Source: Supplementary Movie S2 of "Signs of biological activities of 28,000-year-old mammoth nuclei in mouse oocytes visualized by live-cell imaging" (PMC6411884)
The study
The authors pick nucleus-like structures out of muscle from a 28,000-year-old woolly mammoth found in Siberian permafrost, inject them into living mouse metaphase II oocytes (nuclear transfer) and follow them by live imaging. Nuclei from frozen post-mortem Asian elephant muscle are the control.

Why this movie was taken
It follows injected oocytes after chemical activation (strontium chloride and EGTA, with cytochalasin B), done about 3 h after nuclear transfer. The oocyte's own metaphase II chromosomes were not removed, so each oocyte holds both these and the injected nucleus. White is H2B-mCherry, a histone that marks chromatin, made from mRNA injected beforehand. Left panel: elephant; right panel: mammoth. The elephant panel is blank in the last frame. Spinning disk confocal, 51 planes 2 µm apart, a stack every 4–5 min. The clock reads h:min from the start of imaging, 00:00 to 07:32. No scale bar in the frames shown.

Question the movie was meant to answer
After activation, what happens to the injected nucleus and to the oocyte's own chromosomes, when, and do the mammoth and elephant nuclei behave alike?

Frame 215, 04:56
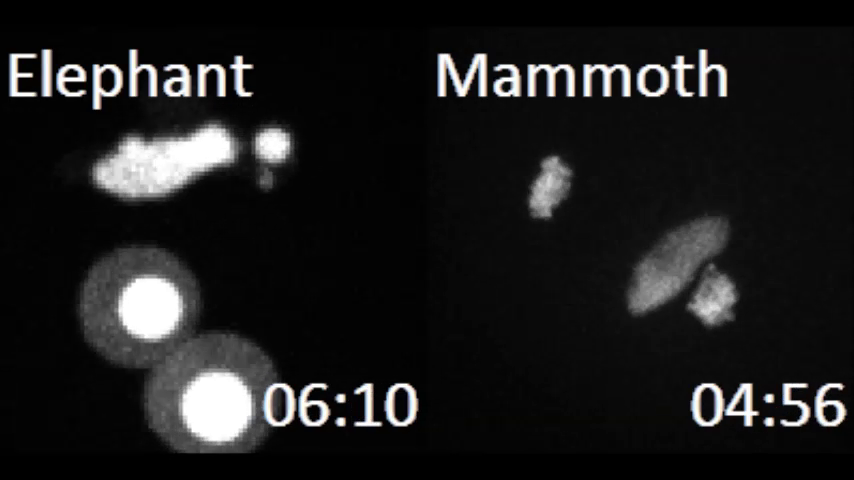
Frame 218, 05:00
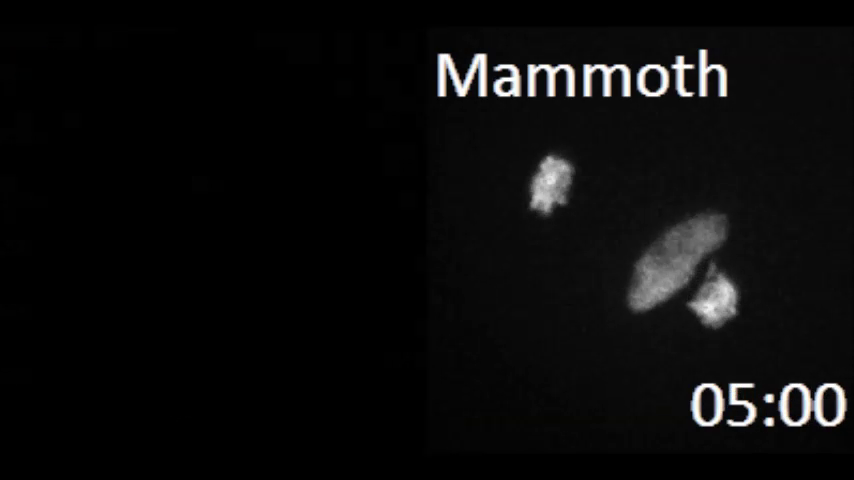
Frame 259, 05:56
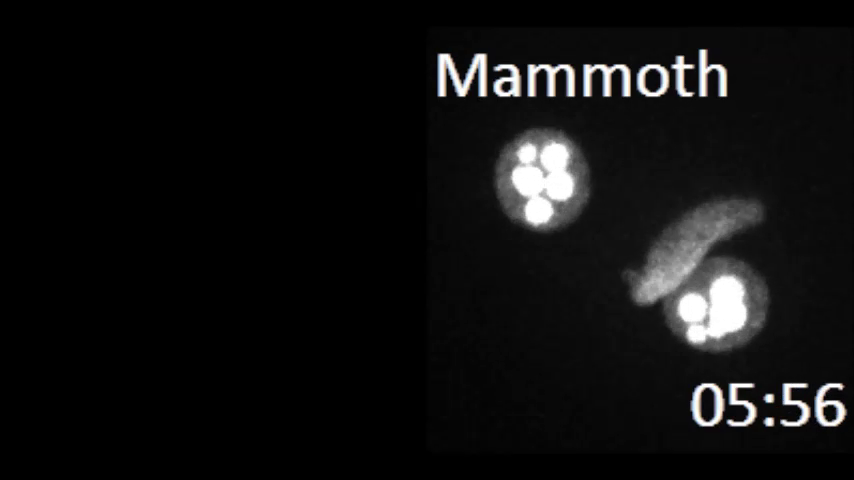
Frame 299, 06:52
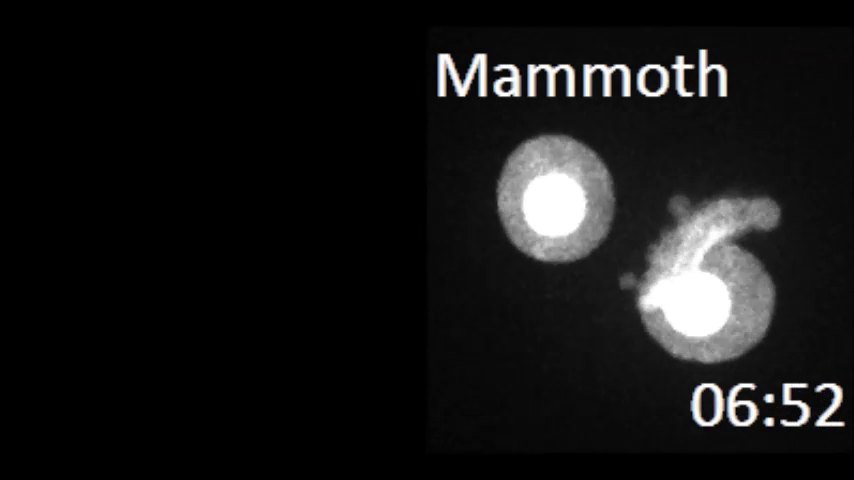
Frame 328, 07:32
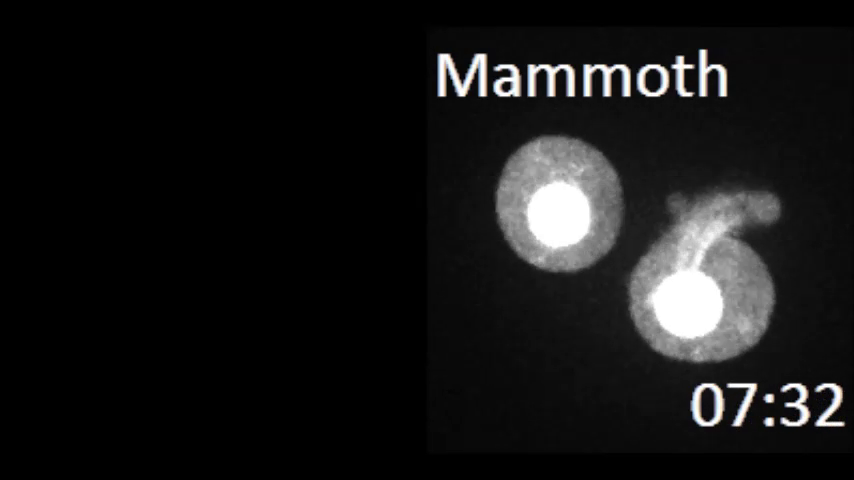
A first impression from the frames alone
The near pronucleus appears to take in one end of the mammoth nucleus, leaving an H2B-rich strip that runs to its round body. Seen: at 06:12–06:24 the mammoth nucleus's end is a distinct tip outside or at the pronuclear edge. By 06:52 the pronucleus spreads over it. By 07:16–07:32 the pronuclear outline passes smoothly outside the old tip, the tip is only a small bump, and the dimmer outer flank merges with nucleoplasm. A bright strip still leads from the outer body to the round body. Inference: part of the ancient chromatin may be enclosed and decondensed inside a working pronucleus, with the strip as a resistant core. Alternative: the two overlap in depth in a projection.

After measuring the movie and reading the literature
Mouse pronucleus overlaps mammoth nucleus; absorption not shown
In one egg, a growing mouse pronucleus spreads across one end of the injected mammoth nucleus in a flattened movie, but that end mostly disappears behind an overexposed round body and dims little more than the rest of the nucleus, so the movie gives no good evidence that mammoth chromatin is taken in and loosened.

No z-sections, envelope label or mammoth DNA probe are available, so whether the mammoth nucleus is inside or merely above the pronucleus cannot be tested. What can be judged, in one oocyte, is whether its end visibly loosens.

After activation the mouse chromosomes form two pronuclei, one beside the mammoth nucleus. The first reader saw that pronucleus swell over one end, leaving a bright strip running to its round body, and suggested uptake.

The overlap is real. The pronucleus grows from 54 to 72 px in radius and ends as a near-circle passing outside the old tip.

The two features that suggested uptake have simpler causes. The strip is not new: it is the inner half of the mammoth nucleus, already its brighter half before overlap. Shaft brightness inside versus outside the final outline is 1.35 before, dips to about 1.22, and ends at 1.33. The strip seems to end on the round body because that body is overexposed. The tip's visible area drops from 580 to 131 px, but the overexposed body slides about 12 px towards it while the tip's edge shifts about 4 px. A still tip that fades with the rest and is covered predicts most of the drop. A late shortfall, 114 px seen against 168 expected, remains; it could be slight retraction, slight loosening or model error.

If enclosed chromatin were loosening, the shaft inside should fade more than outside. It keeps 92-100% of its signal against 84-87%. Nucleoplasm of similar brightness can hide losses of dim material. The nucleoplasm profile is flat, as in a maximum projection, so the dim flank would disappear without changing.

Against this reading: the tip dims slightly more than the outside shaft, the near pronucleus grew more than its sister (x2.39 against x1.95 in R cubed), and the nucleus would have to lie roughly 10 um off-centre in depth to be outside.

Elsewhere, one of three post-activation oocytes has contact (S4); its tip overlaps the pronuclear rim and stays bright for over four hours. The two in S6 never touch.

Fig 3f shows the overlap at 06:48 but marks only blebs. The paper reports a chromosome piece entering a pronucleus in a different oocyte, and Table S9 notes entry for that one only. Eight searches surfaced no report of a formed pronucleus absorbing part of an injected nucleus.

My judgement: overlap in depth or denting, about 80% likely. Uptake with decondensation is not supported; enclosure without loosening is untested.

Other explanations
1) Enclosure plus decondensation of the tip (about 7%). For: late residual tip loss, smooth outline past the tip, extra growth of the near pronucleus. Against: no selective fading of the shaft inside the outline, tip edge nearly fixed; growth is one pair of sisters.
2) Enclosure or envelope fusion without decondensation (about 10%). For: smooth outline and depth of the shaft inside it. Against: nothing in the pixels requires it. Brightness is blind to it; z-sections or a lamin/pore label would decide.
3) Slight retraction or tilt of the tip as the pronucleus pushes (may accompany the main reading). For: body moves about 5 px up, tip edge 3-4 px inward. Against: the near pronucleus centre moves up similarly, so it may be drift.
4) Summed-intensity overlap making a new strip (unlikely). Against: flat profile and a strip brighter before overlap.
5) Bleaching or display change (contributes): parts of the mammoth nucleus outside the pronucleus fade about 13-20% after frame 299.

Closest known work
PMC6411884 (source, opened) is the nearest: same system, reports a mammoth chromosome piece entering a mouse pronucleus in a different oocyte via the anaphase spindle. What differs: that is a fragment captured before envelope formation; here it would be an intact nucleus end and a formed pronucleus, which is not shown. Nothing is left as established new.
PMC6101414 (opened, passages): mouse pronuclei and SCNT pseudo-pronuclei with H2B-mCherry; small nucleolus precursor bodies merge into one, shown as maximum projections. Makes the round body ordinary; no uptake of a neighbouring nucleus in the passages read.
PMC6713701 (opened, passages): somatic nuclei in non-enucleated goldfish oocytes; no absorption by a pronucleus in the passages read.
PMC8609233 (opened, passages): somatic nuclei in mouse four-cell embryos; nothing on nuclear absorption in the passages read.
PMC4829232 (not opened, abstract only): somatic cells in intact pig oocytes.
Eight searches surfaced no report of a formed pronucleus engulfing part of an injected somatic nucleus.

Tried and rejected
Summed-projection explanation of the strip: rejected by flat profile and the strip pre-dating overlap. Tip-area collapse (580 to 131 px) as dissolution: mostly rejected after allowing for the moving round body and fading. Pronucleus bulging round the nucleus: final outline near-circular, only 2-6.5 px excess on the left. Growth excess as absorbed material: one pair of sisters, not decisive. Bleb as a depth marker: the a check track is limited by its search window, so dropped as evidence. The 'nucleoplasm' patch in a check was misplaced early on (it includes changing bright material) and was not used. The model's fade factors (1 to 0.85) were set by hand from the outside parts, so its late residual is uncertain. Elephant panel: its nucleus meets no pronucleus and its display saturates, so no control. About 3 display frames per time point were allowed for.

